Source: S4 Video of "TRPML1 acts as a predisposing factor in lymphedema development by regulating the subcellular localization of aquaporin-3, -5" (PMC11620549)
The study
The authors use mice with surgically induced tail lymphedema and cultured human lymphatic endothelial cells (HLECs) to test whether TRPML1 affects aquaporin-3 and -5, cell water permeability and inflammation.

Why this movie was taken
It is one of five matched movies (untreated control, ML-SA1, ML-SI1, ML-SA1+ML-SI1, BafA1). This one is HLECs given both ML-SI1 (TRPML1 inhibitor, 25 µM, 30 min) and ML-SA1 (TRPML1 agonist, 30 µM, co-incubated). Cells were pre-stained with Calcein-AM (green), a dye in the cell interior used here as a readout of water permeability. A hypotonic stimulus was applied at almost the same moment as recording began. Single panel, inverted fluorescence microscope, 400×. Images were taken every 1 s for 7.5 min and merged into a video of about 15 s; no clock or scale bar is printed, and it is not stated whether every image was kept.

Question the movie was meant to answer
With agonist and inhibitor together, does calcein fluorescence in HLECs change after a hypotonic stimulus, and if so where and when?

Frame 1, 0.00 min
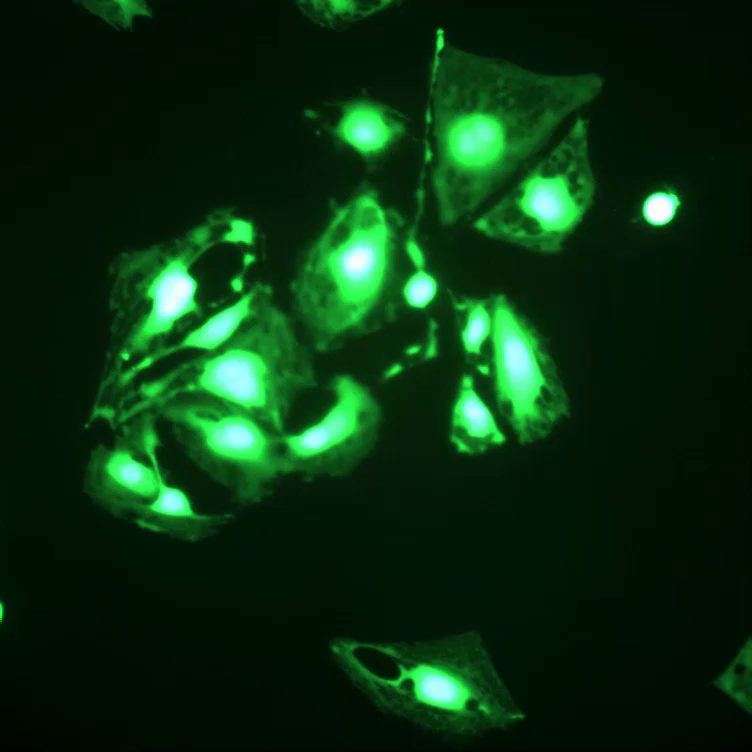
These human lymphatic endothelial cells are alive enough to have cleaved Calcein-AM and kept the product: cytosolic esterases free the dye, and an intact plasma membrane traps it. Calcein fills the cytosol and nucleus, so its brightness mostly follows cell thickness, highest over the bulging nuclear region and faint in the thin, spread lamellae. Those brightest centres look saturated, so the lamellae should report change more faithfully.

When the medium becomes hypotonic, water enters down its osmotic gradient through the lipid bilayer and, faster, through aquaporins. Swelling dilutes calcein and can relieve its quenching; in other cells, regulatory volume decrease then expels ions and water over minutes. TRPML1 releases calcium from lysosomes, and the study asks whether that influences AQP3 and AQP5. Here ML-SI1 opposes ML-SA1, testing whether blocking the channel cancels the agonist's effect on water entry.

The stimulus has only just arrived, so this is close to a baseline, though not certainly before swelling. The cells are sparse and uneven: some spread broadly, others are spindle-shaped, and a few small ones are rounded, perhaps detaching or dying. Beaded, thin processes and dye-excluding holes, probably vacuoles or gaps between cell extensions, already exist, so the hypotonic shock need not have caused them.

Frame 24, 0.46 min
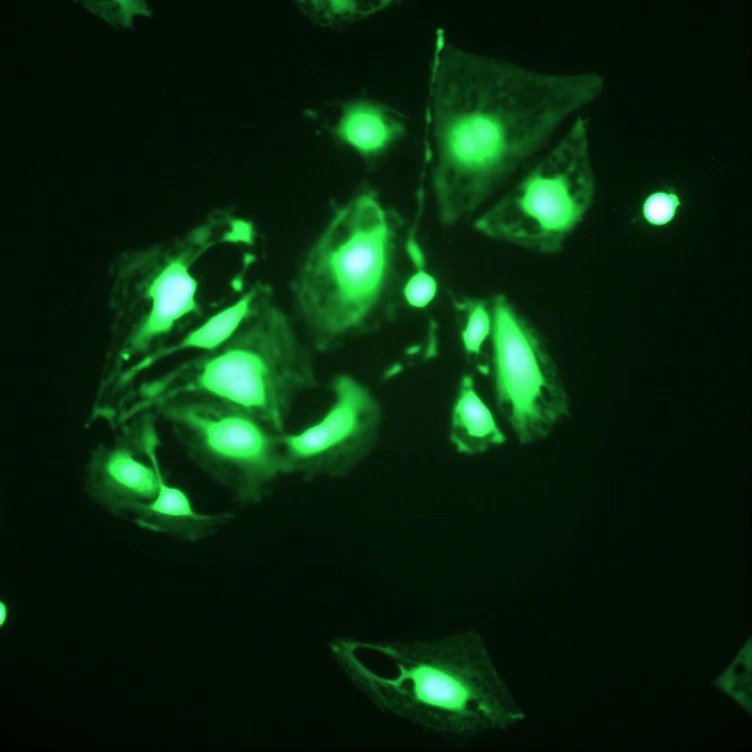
The HLECs keep their shape through the first half minute, but their calcein signal already falls by about a fifth, with no sign of a fast swelling burst. The thin lamellae and the less saturated nuclear region of the large spread cell show the loss, while the brightest rounded cell is too saturated to report it well. Cell outlines, beaded processes and dye-free holes stay essentially the same, and no blebs form. A bright body, probably a loose rounded cell, edges a little further into view at the border of the field.

In astrocytes and HEK cells, hypotonic swelling raises calcein fluorescence with time constants of about 3–9 s, because dilution relieves quenching (PMC10500071). No such rise appears here, although in widefield imaging a cell that thickens over a fixed footprint keeps the same dye in the light path, so swelling could still be occurring. A loss shared by cells of every shape fits photobleaching or dye leak at least as well as water influx. It cannot yet show whether ML-SI1 has cancelled ML-SA1's effect.

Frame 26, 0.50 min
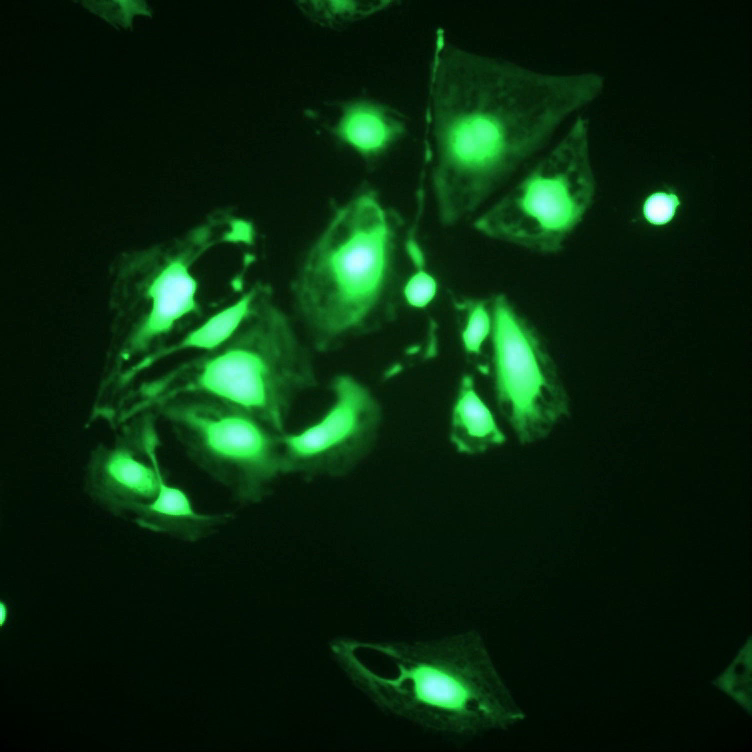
The HLECs do not visibly change shape over these two or so seconds, and their calcein signal simply continues its gradual fall. Lamellae, beaded processes and dye-excluding holes keep their outlines, and no cell blebs, retracts or suddenly loses its dye, so the plasma membranes still appear intact.

The bright perinuclear regions lose about 3% of their signal, in cells of very different shape and thickness, including cells that do not touch. The loss arrives in small steps because the video updates in steps, but its size matches the rate of the preceding half minute. Water entry should proceed at a rate set by each cell's surface-to-volume ratio and membrane permeability, so a loss shared this evenly more likely comes from bleaching by the excitation light than from dilution.

The interval is too short to reveal slow water entry or volume recovery, and it adds no evidence about whether ML-SI1 is offsetting ML-SA1.

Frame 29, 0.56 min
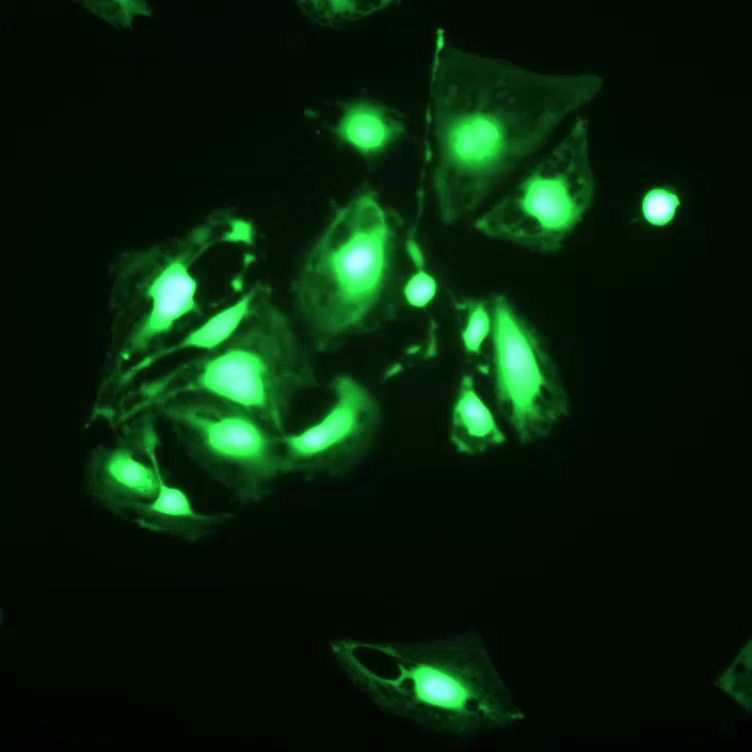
The spread HLECs still hold their footprints and show no swelling response over these three to four seconds: beaded processes and dye-excluding holes keep their outlines, and the thick nuclear regions lose only a percent or two. Faint lamellae look clearly dimmer in one step, but the empty background darkens by nearly the same amount, so this is mainly lost stray light or image processing rather than dilution or dye loss.

What changes is the loosely attached material. The bright body at the edge of the field, probably a rounded cell, is lost from one image to the next, leaving only a faint trace. In the same image the isolated rounded cell is nudged slightly while the spread cells stay put. A brief movement of the medium would explain both, so drift out of the field is the likelier fate. Rupture is less likely, because no cloud of released dye brightens the surroundings, but the partial view cannot exclude it. One lost body at the border does not report on TRPML1 or aquaporins.

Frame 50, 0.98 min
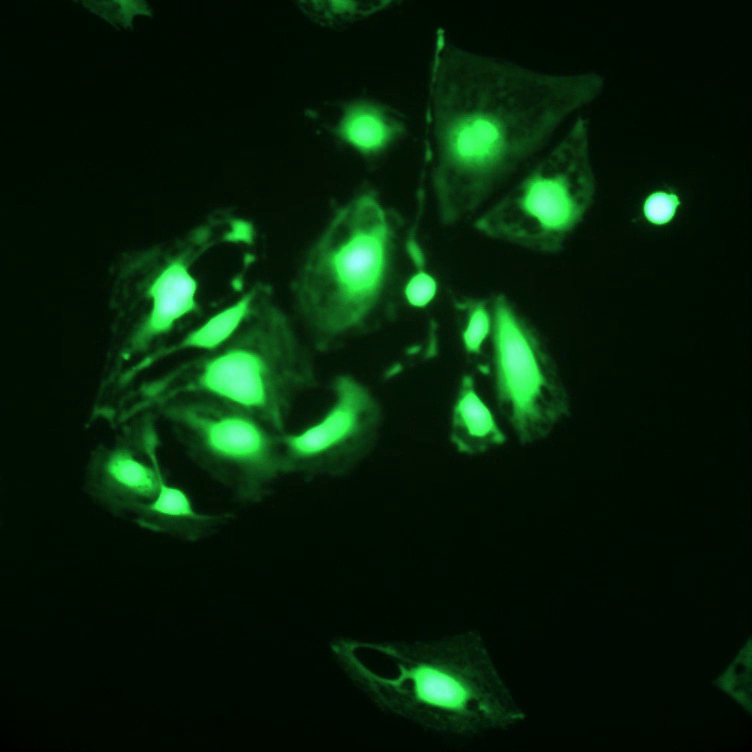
The HLECs go through most of their first minute in hypotonic medium without visible swelling, blebbing or abrupt calcein loss, but their signal keeps falling steadily, by about a sixth over these 25 seconds. Nuclear regions and lamellae lose a similar fraction; the lamellae seem to hold steady only because the empty background lifts beneath them. Spread cells keep their footprints, and the beaded processes and dye-excluding holes stay as they were.

What fails to happen here may matter most. In the matched agonist-only movie, many bright calcein spots break out along the margins and thin lamellae between about 0.5 and 0.9 min. No such outbreak occurs in these cells over the same period, which fits ML-SI1 preventing the agonist's effect, though one field per condition cannot prove it. In other cells calcein reports swelling within seconds (PMC10500071), so a rapid influx could also have been small, hidden as added height, or partly over before recording began.

The isolated rounded cell settles back slightly, consistent with weak attachment, and the faint trace of the lost border object is gone.

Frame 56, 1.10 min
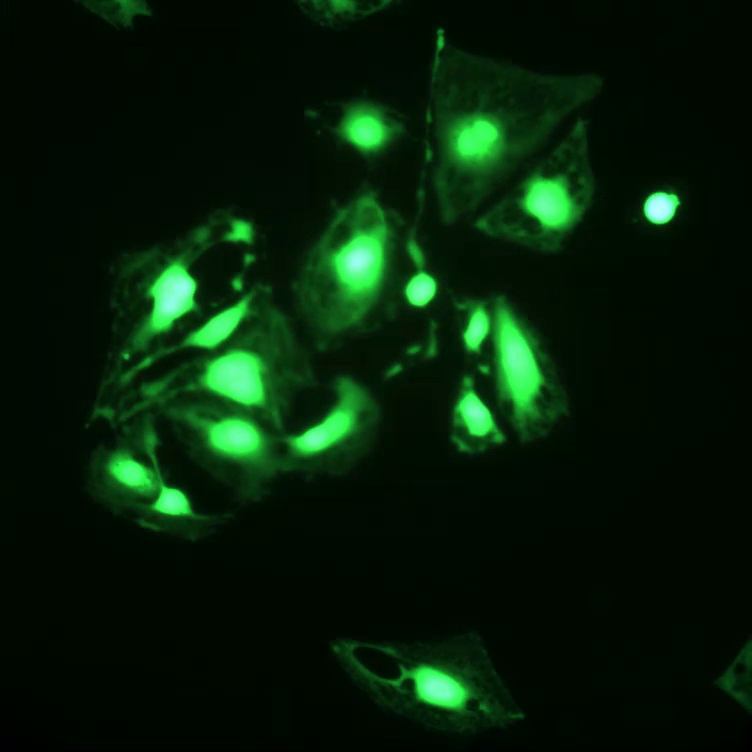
The HLECs show no shape response over these seven seconds or so, while their calcein signal slips by about another 5%. Spread cells keep their footprints, the small rounded cell stays joined to its beaded process, and the dye-excluding holes neither grow nor close, so membranes and attachments still appear intact. Part of the lamellar dimming is shared with the empty background, but nuclear regions and lamellae both fall by a similar small fraction beyond it, as in the previous interval.

Just over a minute into the hypotonic stimulus, the cells therefore show neither a delayed swelling burst nor an obvious recovery from swelling, and still no bright spots along their margins. Their volume may be near steady, or water may still be entering slowly and raising cell height, which this view cannot resolve. Either state is compatible with ML-SI1 limiting the agonist's effect, but neither demonstrates it.

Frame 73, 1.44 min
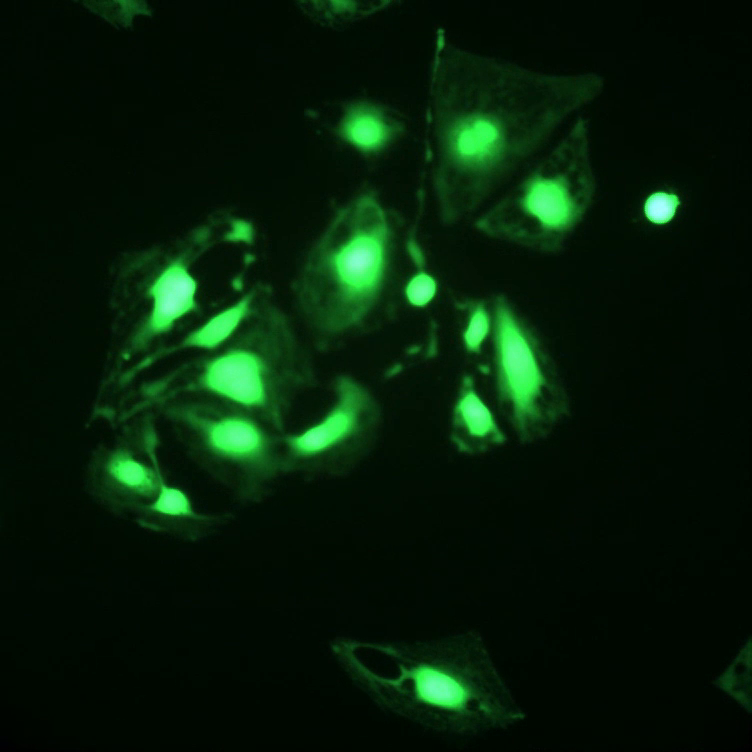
The HLECs keep their shape over these twenty seconds but lose about another tenth of their calcein signal, nearly a minute and a half into hypotonic medium. The fine processes are informative here: their high surface-to-volume ratio should make them equilibrate early, and in neurons hypotonic medium widens the beads on axons (PMC11706780). The existing beads neither enlarge nor merge visibly, and no new ones appear, so any ongoing volume change is probably slow or small, or the fastest phase came before the first image.

Nuclear regions of spread, spindle-shaped and rounded cells fall by much the same fraction, and the lamellae fall too. Such an even loss, with no brightening anywhere, fits photobleaching better than dequenching or water entry at cell-specific rates. The lack of a swelling response is compatible with ML-SI1 restraining ML-SA1, but does not by itself show it.

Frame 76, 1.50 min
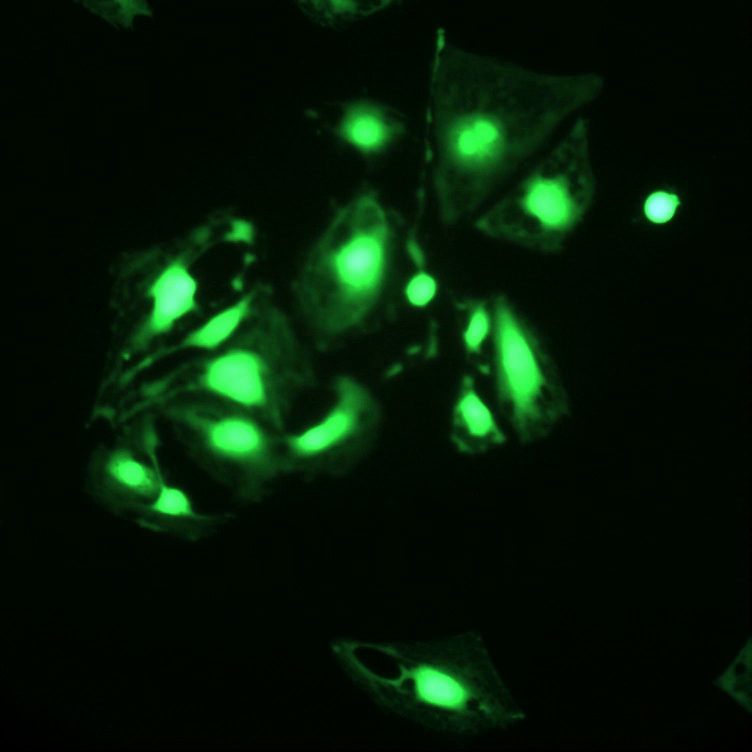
The HLECs do not visibly respond over these three to four seconds. Spread cells, the rounded cell on its beaded process and the vacuole-like holes keep their outlines, and calcein stays inside the cells, so their membranes still hold the dye at a minute and a half in hypotonic medium. The small shift in the faint lamellae comes in one step with a darkening of the empty background, so it is not evidence of dilution or leak.

Such a short interval can rule out only an abrupt event, such as lysis or sudden blebbing, in the cells in view. It says little about slow water entry, or about a volume recovery that could be balancing it, and it leaves open whether ML-SI1 is restraining the agonist.

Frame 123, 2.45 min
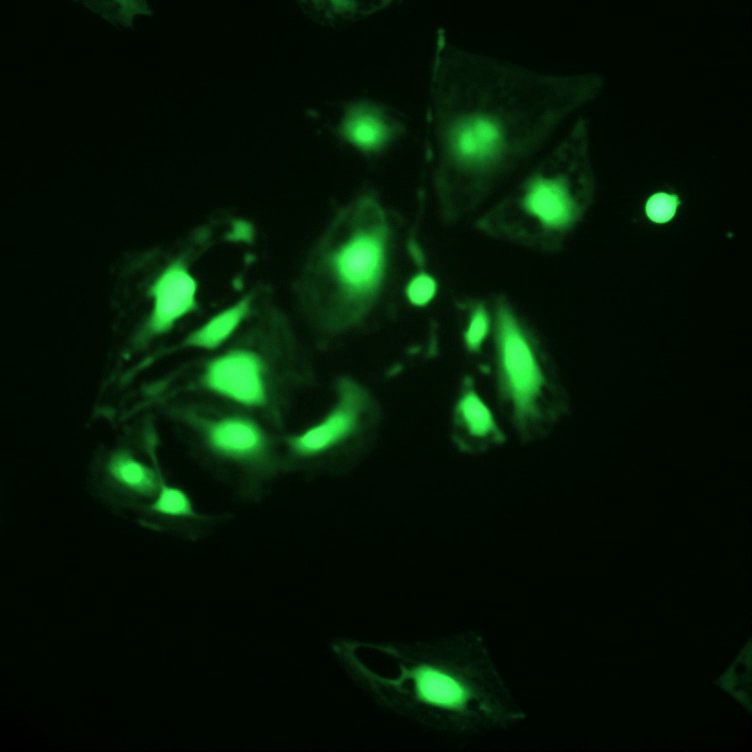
The HLECs lose about another fifth of their calcein signal over this minute, without detectable spreading, retraction or lysis. The loss is gradual. The large spread cell with the two-lobed nuclear region dims clearly, and the centres of the neighbouring cells and the isolated rounded cell weaken too as they come out of saturation.

Cells of very different shape and attachment share the fall, and beads and dye-free holes keep their form. The untreated cells in the matched movie fade at a comparable pace, so the loss need not involve either drug. Photobleaching probably dominates, with slow export of calcein possible; swelling or a small focus drift could contribute.

One local change runs the other way. In the lone spread cell with the large oval hole, a tiny calcein spot at one corner of the margin brightens after about 1.6 min while the lamella around it fades. It may be a small bleb or a retracting tip gathering cytosol; it is a single spot in one cell.

A tiny calcein-bearing speck passes the isolated rounded cell and moves away, probably a drifting cell fragment; the cell itself keeps its bud.

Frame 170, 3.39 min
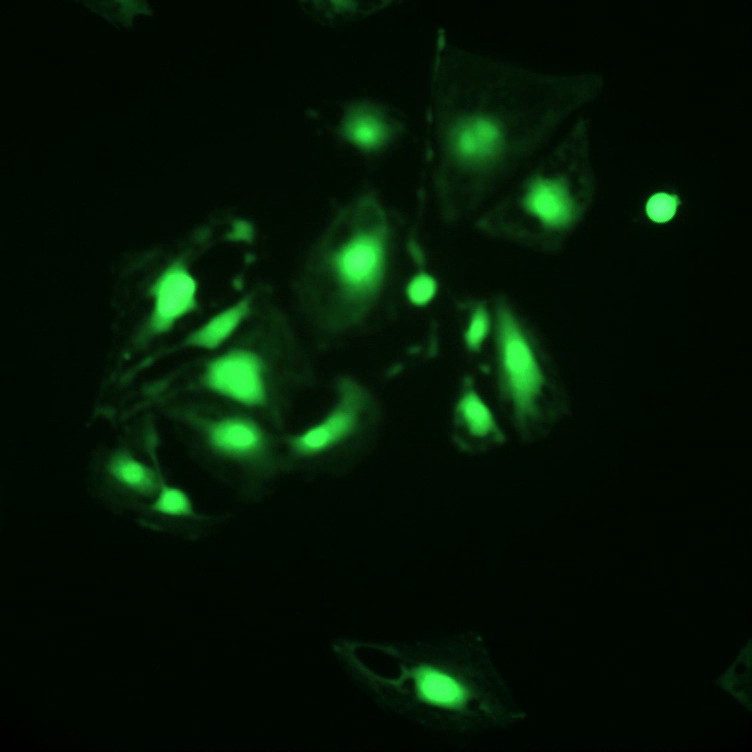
The HLECs keep losing calcein signal, by about a sixth over this minute and with no sudden step, while spread cells hold their footprints. The cores of the spindle-shaped and curved cells appear narrower because less of each thick region remains near saturation; their outer outlines stay put, so neither nuclei nor cells are visibly shrinking. The isolated rounded cell now visibly shares the loss, as its washed-out centre gives way to an even, dimmer disc.

More than three minutes into hypotonic medium, the lack of general brightening gives no sign of net dequenching. A fall of similar size in separate cells fits photobleaching best, though calcein export, slow swelling or focus drift could add to it. Intact beads and dye-free holes argue against lysis or gross swelling, but not against modest water entry that raises cell height.

In the lone cell with the oval hole, the corner spot stays bright against the fading lamella, and a second begins to stand out on the opposite margin, so this small local process is continuing. The drifting speck leaves the field, supporting its reading as loose debris.

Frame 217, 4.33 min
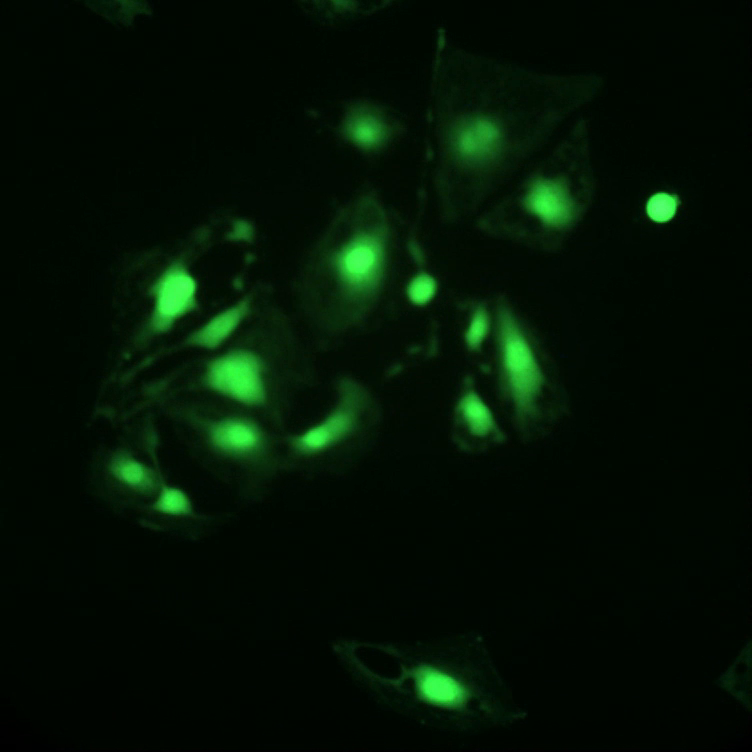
The HLECs continue their loss of calcein signal past four minutes in hypotonic medium, at roughly 15% per minute, still without swelling or retracting. The dimming remains gradual: the two-lobed nuclear region of the large spread cell, the spindle-shaped and curved cells, the faint lamellae and both rounded cells all weaken, while footprints, beads and dye-free holes stay fixed.

Export across the membrane should drain thin, spread cells faster than compact ones, whereas photobleaching should remove a similar fraction from all. The isolated rounded cell and the rounded cell on its beaded process lose at least as large a fraction as the spread cells' nuclear regions, which favours photobleaching, although export cannot be excluded.

Volume recovery, if under way, could go unseen, because losing water lowers cell height without removing dye. The one local exception is still the lone cell with the oval hole, where the second spot on its margin brightens further and a third tip begins to. This is sparse, slow and confined to one cell, so it is not a delayed response of the population, and its cause is unknown.

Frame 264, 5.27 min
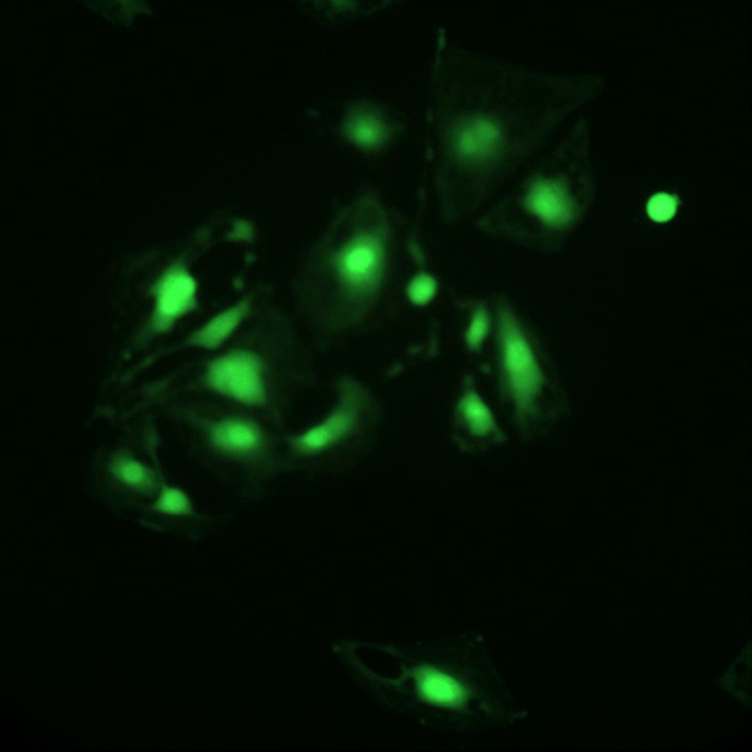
The HLECs keep losing calcein signal past five minutes in hypotonic medium, by about 11–13% over this minute, with no change in footprint, beads or dye-free holes. The large spread cell's two-lobed nuclear region and the spindle-shaped cell weaken without a sudden step. The small rounded cell on its beaded process dims by much the same fraction, and so does the isolated one, which again leans toward photobleaching over export.

The rounded cells also offer a check on swelling. A spread cell can hide added water as height, but a nearly spherical one should widen as it swells. Neither rounded cell widens here by more than a few percent, so large ongoing swelling is unlikely in them. A 10% volume gain, however, would widen a sphere by only about 3%, too little to judge, and these cells may not represent healthy spread HLECs. The cells may be near a steady volume, but this does not show that ML-SI1 is what holds them there. The few margin spots of the lone cell with the oval hole persist.

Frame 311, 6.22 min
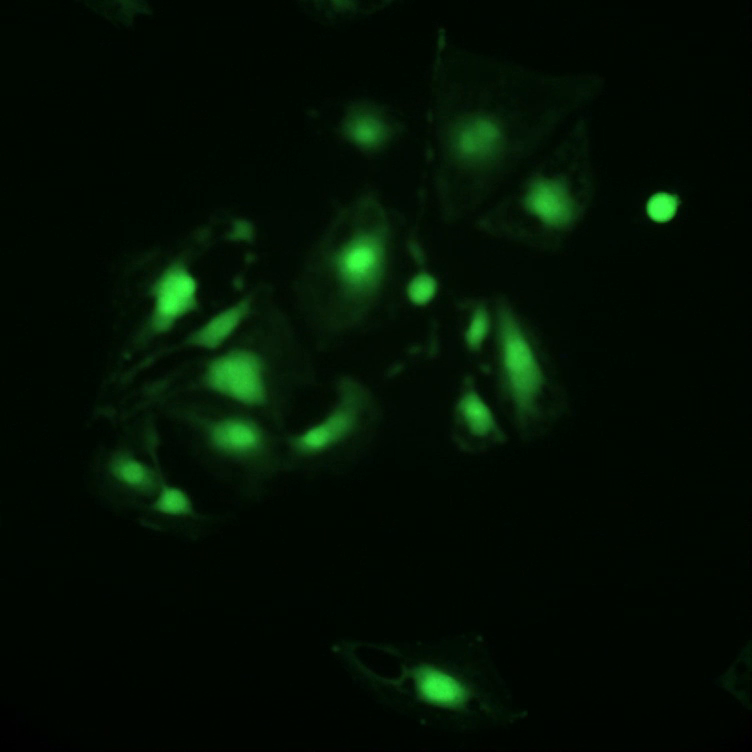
The HLECs carry on their stepless loss of calcein signal past six minutes in hypotonic medium, but more slowly: about a tenth goes in this minute, against roughly 40% in the first. The two-lobed nuclear region of the large spread cell and the diffuse cell beside it dim a little more. Footprints, beads and dye-free holes hold, and neither rounded cell widens or shrinks visibly.

The shape of this fall does not identify its cause. Photobleaching can slow in this way when some of the dye is more readily bleached, and export slows as dye runs out. Water entry would also slow as the osmotic gradient runs down, but in this view changing cell height can offset dilution, so swelling or its recovery might leave little trace. What counts more is that spread and rounded cells still lose similar fractions, which favours bleaching.

In the lone cell with the oval hole, the pointed corner beside the hole brightens while its lamella fades, joining the earlier margin spots. The same few places are involved, so this remains a local event. The general steadiness is compatible with ML-SI1 restraining ML-SA1.

